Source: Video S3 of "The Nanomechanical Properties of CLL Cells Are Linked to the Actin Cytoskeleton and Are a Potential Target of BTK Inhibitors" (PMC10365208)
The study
The authors compare the cytoskeleton and mechanical properties of primary human B lymphocytes from patients with chronic lymphocytic leukemia (CLL) and from healthy donors, using super resolution microscopy, atomic force microscopy, real-time deformability cytometry and osmotic shock.

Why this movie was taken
It illustrates the osmotic shock experiment on one cell. Cells were attached to polyornithine-coated wells in 100 µL PBS; in the experiment, 450 µL of pure water was injected after the first 50 s. Left panel: bright-field time-lapse of the cell, without a fluorescent marker. Right panel: the same cell with its area, as segmented by the authors' MATLAB software, filled in blue; the blue is a computed mask, not a stain. The cell radius is taken as half of the major axis of this area. Recordings were made at 1 frame per s for 30 min with adaptive focus; the movie has 99 frames, with no clock or scale bar, so its frame interval is unsure. Whether this cell is from a patient or a healthy donor is not stated.

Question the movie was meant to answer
How do the area and appearance of a single cell behave over time when the medium is made hypo-osmotic?

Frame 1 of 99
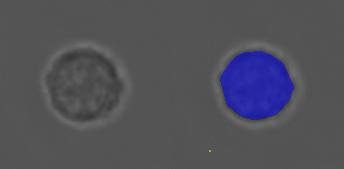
This is a single primary B lymphocyte, a small blood cell whose nucleus normally fills most of its volume, leaving a thin shell of cytoplasm. Beneath the plasma membrane, a cortex of actin and myosin sets surface tension and supports microvilli and folds, which store spare membrane. Polyornithine, a polycation, holds the negatively charged cell surface to the well.

In PBS, water is near osmotic balance across the membrane. Adding 450 µL of water to 100 µL dilutes the salts about 5.5-fold, to roughly 50 mOsm, so water should rush in faster than solutes can leave. The test is how far the cell can swell as it unfolds spare membrane, whether it restores its volume by releasing K⁺, Cl⁻ and organic osmolytes, as lymphocytes do under milder shocks, or whether its membrane fails.

The cell now looks intact and unswollen, probably still before the water arrives. Its outline is nearly round but slightly angular, with small bulges on opposite flanks, suggesting a surface not yet stretched taut. The mottled interior and dark rim show that its contents still differ optically from the medium; the mottling probably reflects chromatin and organelles. The computed mask follows this outline closely, giving a baseline for projected area.

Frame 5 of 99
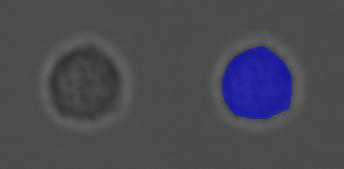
The cell holds its size through frame 4 while it keeps remodelling its edge, and the first rise in computed area, about 6% in frame 5, is not convincing swelling. The area also changes shape: the cell is slightly narrower in one direction and slightly taller in the other, and its dark body in bright field is only 1-2% larger. The bulges on opposite flanks have flattened, while new corners have appeared elsewhere on the rim, one of them persisting from about frame 3 and becoming a blunt point. This is probably the actin cortex pushing out and withdrawing small folds or ruffles, which would mean that the surface still holds slack membrane. Inflation by water should instead round the outline and smooth such corners away.

In the current frame the whole field darkens, the halo widens and the cell's fine texture blurs, which indicates a change in focus or illumination, not in the cytoplasm, and a wider blurred edge could push the mask outward. It could mark the water injection disturbing the well, but the cell itself does not yet show a clear osmotic response.

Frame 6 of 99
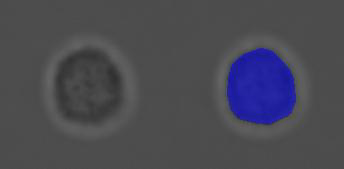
The cell has still not clearly swollen. Its computed area adds about 3% and now stands 9-10% above the steady level of frames 1-4, but its dark body in bright field is only about 2% larger, so the blurred edge probably accounts for most of the gain. The mask is longer on one axis and slightly narrower on the other. Because radius is taken from the major axis, which lengthens by about 5%, this shape change raises the measured radius with little sign of water entering.

The whole cell has shifted by roughly a fifteenth of its diameter, with its halo moving along and no leading edge extending. That argues against crawling and fits a passive displacement, probably of the well or stage, or a push from fluid flow if water is now being injected. The darker field persists, so the disturbance seen in frame 5 was not a single-frame flicker.

The blunt point and the sharp corner on the lower flank have both softened, but other stretches of rim remain flat. Incoming water could be starting to smooth the folds, yet cortical remodelling or the changed focus explains this equally well.

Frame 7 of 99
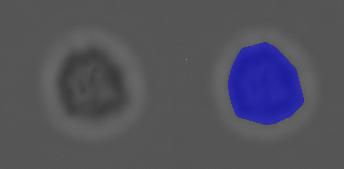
The computed area jumps by about 13% in one step, far more than in the two frames before, but the cell itself does not convincingly show swelling. In bright field its dark body widens only slightly and does not get taller, and the mask now runs past it above and below into the blurred edge. The halo has also spread outward, so defocus, probably from the injection disturbing the well, could account for most of the gain.

The cell's shape also argues against simple inflation. Its outline has become more angular, with a blunt corner on one lower flank and flattened sides between corners, whereas rising pressure should round a slack surface. If some water has entered, the cell probably still has enough folded membrane to take it up without tension. Local cortical pushing or uneven attachment to polyornithine could also make the corners.

The interior mottling has merged into coarser dark streaks inside a thicker rim; defocus could do this, so it is not yet evidence that chromatin or cytoplasm is diluting.

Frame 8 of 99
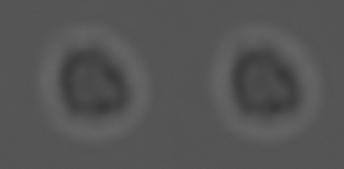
The cell is still present and shows no clear swelling, although the software finds no cell area in this frame. The loss of the mask is a segmentation failure caused by deeper defocus, not lysis: in bright field, the cell keeps a continuous dark rim and contrast with the medium, which a ruptured cell emptying its contents would probably lose. Its dark body is about as wide and tall as before, so the area jump in frame 7 now looks even less like water entry.

The cell remains angular, with one upper flank flattened or slightly indented between two blunt corners. If real, that shape means the membrane and cortex are not yet inflated taut, and spare surface probably remains to absorb water. The fine interior mottling has nearly vanished, leaving a smoother centre and two darker patches at the rim. Diluting cytoplasm or chromatin could contribute, but blur alone explains it, so early water entry can be neither measured nor excluded here.

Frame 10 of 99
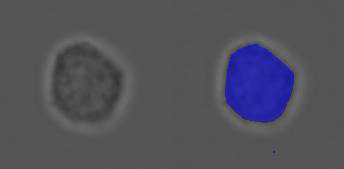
The cell has come through the disturbance intact, with membrane and contents retained. It stays blurred through frame 9, then comes back into focus with a continuous rim and a finely mottled interior. Since the mottling returns so abruptly, its earlier loss was blur, not dispersal of chromatin or dilution of cytoplasm.

The cell remains polygonal, with one long straight upper flank between two blunt corners. That flank was already flattened while out of focus, so it is probably real, though its slight indentation is gone. Local cortical tension or uneven attachment could hold it flat; either way, the cell has not been inflated into a sphere and probably keeps spare membrane.

Compared with the focused cell before the disturbance, the cell is about a tenth taller but slightly narrower, and its projected area is about 5% larger in bright field and 9% larger in the mask. This is the first gain seen in a focused cell, so some water has probably entered, although the halo is still broader than at the start and a different focal plane could supply part of it. The cell is also about 15% longer than wide, so the major-axis radius overstates its average size.

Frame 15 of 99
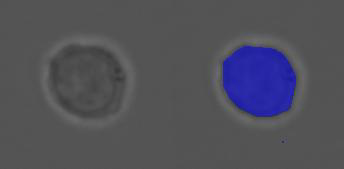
The cell now looks as if water is diluting its contents, although its footprint has not grown. Between frames 11 and 12, the coarse mottling gives way to a paler, smoother interior, and the long flat flank bows outward. Unlike the earlier blurring, this change persists while the rim and small granules stay distinct, so defocus alone is a weaker explanation, though a shifted focal plane could contribute. Chromatin loosens as ions are diluted in other hypo-osmotically treated cells, which probably explains the lost texture here.

A smooth inner contour, probably the nuclear edge, now separates from the plasma membrane along the lower right, leaving a pale cytoplasmic crescent. Dark granules, perhaps lysosomes or other organelles, become visible at the adjacent flank. The membrane over the crescent forms a corner, so the cell is not yet evenly taut.

The cell becomes wider but shorter, with nearly unchanged computed area. Any added volume could lie in its unseen height, accommodated by unfolding membrane.

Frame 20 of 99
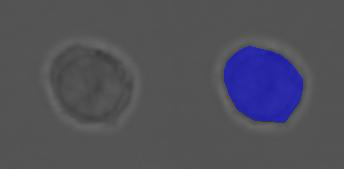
The cell now swells clearly, and the extra room appears mostly in its cytoplasm. Its computed area rises by roughly a tenth, mainly from frame 17 onward, to about a fifth above its starting size, and the bright-field body enlarges to match while the rim stays readable, so defocus explains little of it. This is probably water entering faster than the cell can release solutes.

The smooth, round inner contour, probably the nuclear edge, keeps nearly the same size while pale cytoplasm widens around it, first at the upper left flank and then opposite. The cell bulges unevenly: a corner at the upper left fades by frame 19, a point on the right flank sharpens then blunts, and another appears at the lower right. Pressure is probably lifting membrane where the cortex or its attachment is weakest, as in blebbing, with actin then pulling it back. The mask's straight edges exaggerate these points, and they can inflate the major-axis radius. The swelling remains modest, with no sign of rupture.

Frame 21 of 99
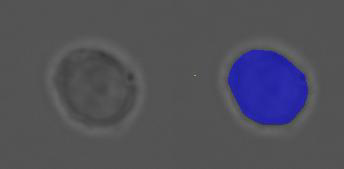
The cell pauses in its spread but rounds off its bulges: the projected area stays the same to within a few percent, while the lower right corner and the upper left point both blunt into smooth curves. Two explanations fit. Continued water entry may be evening out the surface by drawing on folded membrane, with any added volume hidden in the cell's height, or the cortex may have pulled the small protrusions back. The cell is not yet uniformly taut, because its upper right flank has straightened and ends in a new corner.

A compact dark granule now stands out just inside that corner, where only faint marks were visible before. It is probably an organelle such as a lysosome, brought into focus or carried outward through looser cytoplasm. The nuclear edge and pale cytoplasmic band blur slightly, and the whole cell shifts with its halo, so a small stage or focus change could contribute. The membrane remains continuous, with no sign of lysis.

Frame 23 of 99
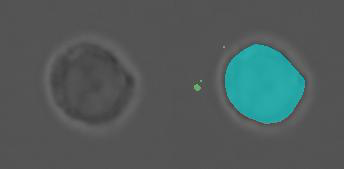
The cell fills out toward a circle while adding little area. Its projected area rises by only about 2% and its bright-field body hardly changes, but the shorter axis lengthens by 3-4% as the longer one shrinks slightly, and the flattened lower left flank bows outward. This is probably pressure redistributing the cytoplasm and drawing on folded membrane, with water entering slowly at most. Because the change fills in the shorter axis, the major-axis radius falls although the cell is not shrinking.

The lower right bulge persists through frame 22 and subsides by frame 23, probably as a brief membrane protrusion. The straight upper right flank and its point persist, so local cortical tension or attachment probably still resists rounding there.

The dark granule beside that point merges into the rim, and the nuclear edge loses clarity. Defocus could explain both, so neither shows organelle or nuclear breakdown. The mask's changed appearance accompanies small specks picked up outside the cell, and is not a cellular response.

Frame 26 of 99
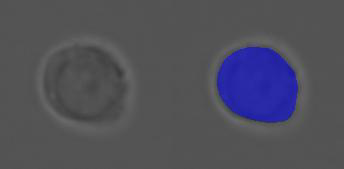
The cell swells again by about 4%, and much of the new room appears in a pale lobe pushed out at the lower right while the point on the right flank blunts. The lobe begins as a slight bulge in frame 24, looks sharp-cornered in frame 25 and is rounded by frame 26, and bright field shows it too, so it is not just unstable edge detection. Cytoplasm is probably flowing under pressure into a bleb where the cortex is weak or detached.

The bright-field body enlarges by a similar amount, so water is probably still entering. The cell also gets shorter and its long axis lengthens by about 4% toward the lobe, so the major-axis radius partly records the protrusion.

The nuclear edge returns as a smooth ring of the same size, with pale cytoplasm beyond it at the left and in the lobe, confirming that the nucleus had only blurred. The dark granule reappears and shifts upward along the right rim as the lobe forms below it; cytoplasmic flow, cortical movement or slight cell rotation could carry it. The membrane remains continuous.

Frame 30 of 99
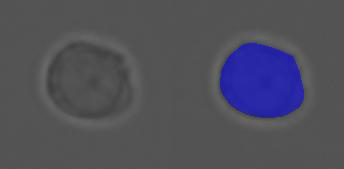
The cell is mainly reshaping its swollen cytoplasm, with only about 2% added to its projected area. The lobe does not retract; it moves step by step up the right flank, and the dark granule climbs the rim ahead of it by a similar angle, roughly 20°. This suggests that cortex and cytoplasm are sliding together around the nucleus, or that the cell is rolling slightly. Rigid rotation alone fits poorly, because the corner at the upper left drifts toward the top, the opposite way. A bleb travelling around the edge, as in the circus movements of other blebbing cells, could also explain this.

The pale cytoplasm thins beside the left rim and forms a clear crescent between the nuclear edge and the membrane on the right, so cytoplasm has probably redistributed. The upper right flank straightens by frame 30, leaving the granule in a corner again, which argues against uniform tension. The long axis lengthens by only 1-2%, so little of this movement would register in the measured radius.

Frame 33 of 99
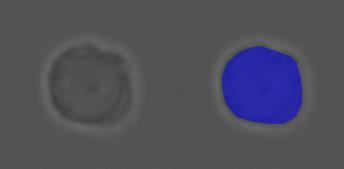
The cell adds only about 2-3% to its projected area, a slow continuation of its swelling, while its shape changes more. It narrows by about 5% and grows slightly taller, so the major-axis radius falls although no water appears to be leaving.

The pointed lobe on the right flank flattens by frame 31, and cytoplasm then fills the lower right, where a broad, rounded bulge forms by frame 33 with the pale crescent beside the nuclear edge extending into it. This corrects my frame 30 reading: the lobe does not keep travelling up the flank, so a steady circus movement is less likely than pressure repeatedly lifting weak stretches of cortex.

Along the upper right flank, a shallow notch develops in bright field between the top bulge and the granule's corner. Probably cortical tension or a membrane fold holds it in, so the surface is still not evenly taut. The mask spans the notch with a straight edge, slightly overstating area. The nucleus shifts with the whole cell; the dark spot near the cell's centre need not belong to it, because a rounded cell can focus light there. The membrane remains continuous.

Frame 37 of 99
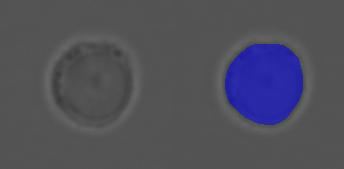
The cell keeps its projected area to within a few percent but becomes rounder, so pressure is probably drawing out its remaining folds rather than visibly enlarging it. The broad lower right bulge flattens by frame 34. A point on the right flank sharpens at frame 35 and is gone by frame 37, while the notch along the upper right fills in. Only a short flat stretch remains at the top, so the surface is still not evenly taut.

The cytoplasm opens between the nucleus and the membrane, first at the upper left and top, then below the nucleus by frame 37. Several dark granules become distinct in this band, and the one on the upper right now sits clear of the rim. Their arrangement changes from frame to frame, which would fit organelles freed to move in diluted, less crowded cytoplasm, though a focus shift could also reveal them. The nuclear edge stays round and similar in size, so the nucleus is not swelling measurably. The membrane remains continuous.

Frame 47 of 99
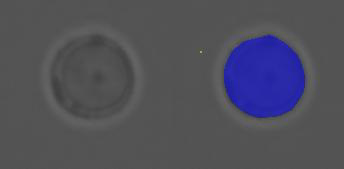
The cell fills out into a near circle, at first without spreading. Its projected area stays flat through frame 44, then rises by about 4% by frame 47, widening along both axes, so water is probably again entering faster than solutes leave. The halo softens slightly, so focus could account for part of this. The flattened flanks bow outward, consistent with further unfolding of spare membrane, and no shrinkage yet suggests volume recovery.

The dark granule slides along the rim from the upper right to the top, about 30-35° around the nucleus. Its corner travels with it, and the notch that opens behind it at frame 42 fills in by frame 44. The granule is therefore probably tied to a stiffer or folded patch of cortex that still resists inflation. Dark material on the opposite flank shifts in the same rotational sense, which makes rolling of the cell or sliding of the whole cortex more plausible than at frame 30.

Pale cytoplasm now surrounds most of the nucleus, whose edge stays smooth and becomes about 4-5% wider around frame 43; the nucleus may be taking up some water, though a focal shift could contribute. Several small granules fade, perhaps dispersing or leaving focus. The membrane remains continuous.

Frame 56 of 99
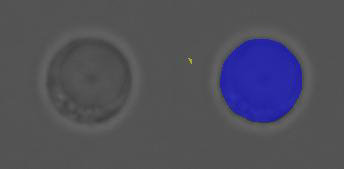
The cell loses its most persistent corner and becomes almost circular, so pressure is probably drawing out one of its last stiff or folded patches. The projected area grows by 3-4%, nearly all of it by frame 53, then levels off to frame 56. Water therefore probably kept entering at about the recent pace before this pause, which could be brief or hide volume added in height.

The dark granule and its corner slide another 25° or so past the top through frame 53, then both fade by frame 55. The dark material on the opposite flank moves in the same rotational sense, from left toward the bottom, which strengthens the case for rolling or whole-cortex sliding.

From frame 51, this dark material breaks up into a cluster of dark and pale spots in the cytoplasm at the lower left, where the crescent widens as the nucleus sits nearer the opposite side. These are probably organelles, perhaps swollen vesicles or mitochondria, though rolling could simply bring them into view. The nuclear edge becomes fainter but its outline does not enlarge. The membrane remains continuous, with no sign of volume recovery or lysis.

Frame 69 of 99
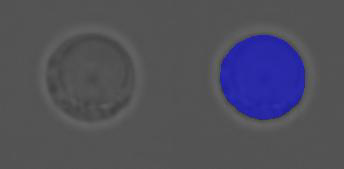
The cell has a nearly circular outline and keeps swelling slowly and steadily. Its projected area rises by about 5%, spread across the whole interval, so influx probably still exceeds solute loss, though the osmotic gradient may be shrinking. Width and height are now nearly equal, so the major-axis radius is close to its most representative. Short flat stretches still come and go along the lower and upper left flanks, suggesting some slack surface remains.

The organelle cluster spreads from the lower left along the bottom toward the lower right, where dark material moves by about 15-20° in the earlier rotational sense, while dark patches appear on the left flank behind it. This fits rolling or cortex-and-cytoplasm sliding, although the cluster could also be dispersing. It fills a crescent that thickens below the nucleus, which sits off-centre toward the top. The nuclear edge enlarges by no more than 1-2% in diameter, so the cytoplasm probably still takes most of the visible gain. The membrane stays continuous, with neither volume recovery nor lysis.

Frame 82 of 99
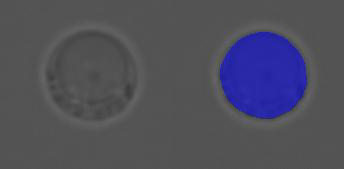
The cell is still swelling slowly. Its projected area rises by about 3-4% in small steps, with width and height growing about equally. Water influx therefore probably still slightly outpaces solute loss, and there is no sign of volume recovery. The flat upper left flank bows out by frame 82, which fits further unfolding of slack membrane, though a blunt corner remains on the right.

The dark material at the lower right condenses into a compact granule and climbs the right flank by about 30° until frame 78, in the earlier rotational sense, then by a few degrees more. Dark spots on the left flank meanwhile descend, completing the same turn, but through roughly half that angle. The shared sense favours rotation of the contents or rolling of the cell; the unequal angles suggest that internal sliding or spreading of organelles through diluted cytoplasm adds to it. The organelles now span a broad crescent beneath the off-centre nucleus.

The nuclear edge is clearer and perhaps 2-3% wider, in step with the cell, so the nucleus may be sharing the gain, although sharper focus could account for this. The membrane remains continuous.

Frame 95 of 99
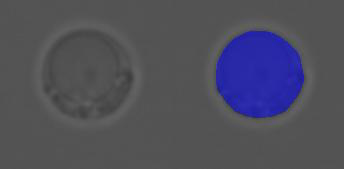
The cell is spreading ever more slowly: its projected area gains only about 2%, most of it by frame 90. Influx and solute loss are probably close to balance, or cortical and membrane tension is starting to resist inflation, though any added height would be unseen. There is still no shrinkage to indicate volume recovery.

The contents keep turning in the earlier sense. The granule on the right climbs by roughly 15-20°, mostly before frame 91, while the dark spots on the left flank descend by a similar or somewhat larger angle and the off-centre nucleus shifts toward the upper left. With the nucleus now taking part, rotation of nucleus and cytoplasm together, through rolling or internal sliding, explains the motion better than dispersal.

Pale spots become clearer beside the granule and among the organelles, perhaps swollen vesicles, though focus could reveal them. The granule again sits at a corner, with the upper right flank flattened by frame 95, so local cortex probably still resists rounding. The nucleus does not measurably enlarge, and the membrane remains continuous.

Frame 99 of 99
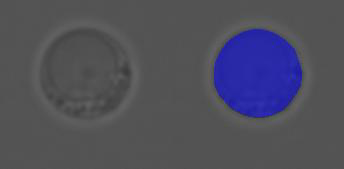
The cell ends the movie swollen, intact and still not recovering its volume. Its projected area rises by only 1-2%, most of it when the flat lower left flank and the corner below on the right round out at frame 97, probably as slack membrane is drawn smooth; a weak corner remains on the upper right. Influx and solute loss are probably near balance.

The contents turn slightly further in the same sense: the spots on the left descend toward the bottom and the granule on the right climbs a few degrees. Pale and dark spots stand out more beside it and beneath the nucleus, perhaps swollen vesicles, while the nuclear edge keeps its size.

Against frames 1-4, area has grown by 50-60%, the lower figure coming from the bright-field halo and the higher from the mask, and the major-axis radius by about 23%. If the cell is near-spherical, that means roughly twice the volume, still below the severalfold swelling of a perfect osmometer at this dilution. Solute loss, cortical resistance, incomplete mixing or unseen height could explain the shortfall.

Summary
A lymphocyte's membrane passes water faster than ions, so dilution drives swelling until solute loss or tension balances influx. Folded membrane over an actin cortex lets it expand without immediate rupture.

This cell starts small, slightly angular and mottled, with a steady area in frames 1–4. A focus disturbance at frames 5–9, probably the injection, leaves it intact and polygonal at frame 10, already 5–9% larger in area, part of which may be focus. Its mottling gives way to a smooth interior by frame 12, probably as chromatin loosens, as in other hypo-osmotically treated cells (PMC5940679). It clearly enlarges from about frame 17, with shifting bulges and corners, levels off between frames 33 and 44 while it rounds up, then grows again, ever more slowly, to the end. Cytoplasm opens around a nucleus that enlarges much less than the cell.

If the 30-minute recording was evenly sampled, frames are about 18 s apart, which fits injection near the disturbance, but this is a guess.

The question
The movie answers this clearly for appearance and well for projected area. The cell becomes larger, rounder, smoother and paler, with a distinct nuclear edge and later a granular cytoplasmic crescent (frames 1, 26, 47, 99). Relative to frames 1–4, its mask area is up about 10% at frame 15, 28% at frame 26, 32% through frames 33–44, 42% at frame 56, 49% at frame 69 and 59% at frame 99; the bright-field halo gives about 50% at the end. The major-axis radius grows by about 23%, but also rises and falls with shape before frame 45. For a sphere, this is roughly twice the volume, still below ideal osmotic swelling. The cell neither shrinks back nor lyses by frame 99. Frames 5–7 give unreliable areas, and frames 8 and 9 have none. Uncertain timing and unseen height prevent exact rates or volumes, and one cell cannot distinguish CLL from healthy.

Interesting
1. The nucleus seems to swell, but less than the cell. Its ring widens by about 8% from frames 13–20 to frame 99, in small steps, while the cell's mean diameter grows by about twice that. Chromatin or lamina could limit it. Moderate confidence, because the ring is faint, shifts with focus, and merges with the rim at the start. Test with live DNA and membrane dyes in three dimensions, with lamin depletion.

2. The contents turn around the cell in one sense: a granule travels about 105° from the right flank past the top (frames 24–53), while opposite material moves along the bottom and then about 75° up the right flank (frames 56–99). The turning is fairly certain, but rolling versus internal or cortical sliding is not, since the two flanks do not always turn equally and the early lobes do not follow. Track surface-bound beads alongside labelled organelles and actin, with and without myosin inhibition.

3. Corners persist through much of the swelling, often beside the dark granule, so stiff or folded cortex may resist inflation locally. Low to moderate confidence, since the mask sharpens edges. Image actin and membrane together, map stiffness by atomic force microscopy, and depolymerise actin.

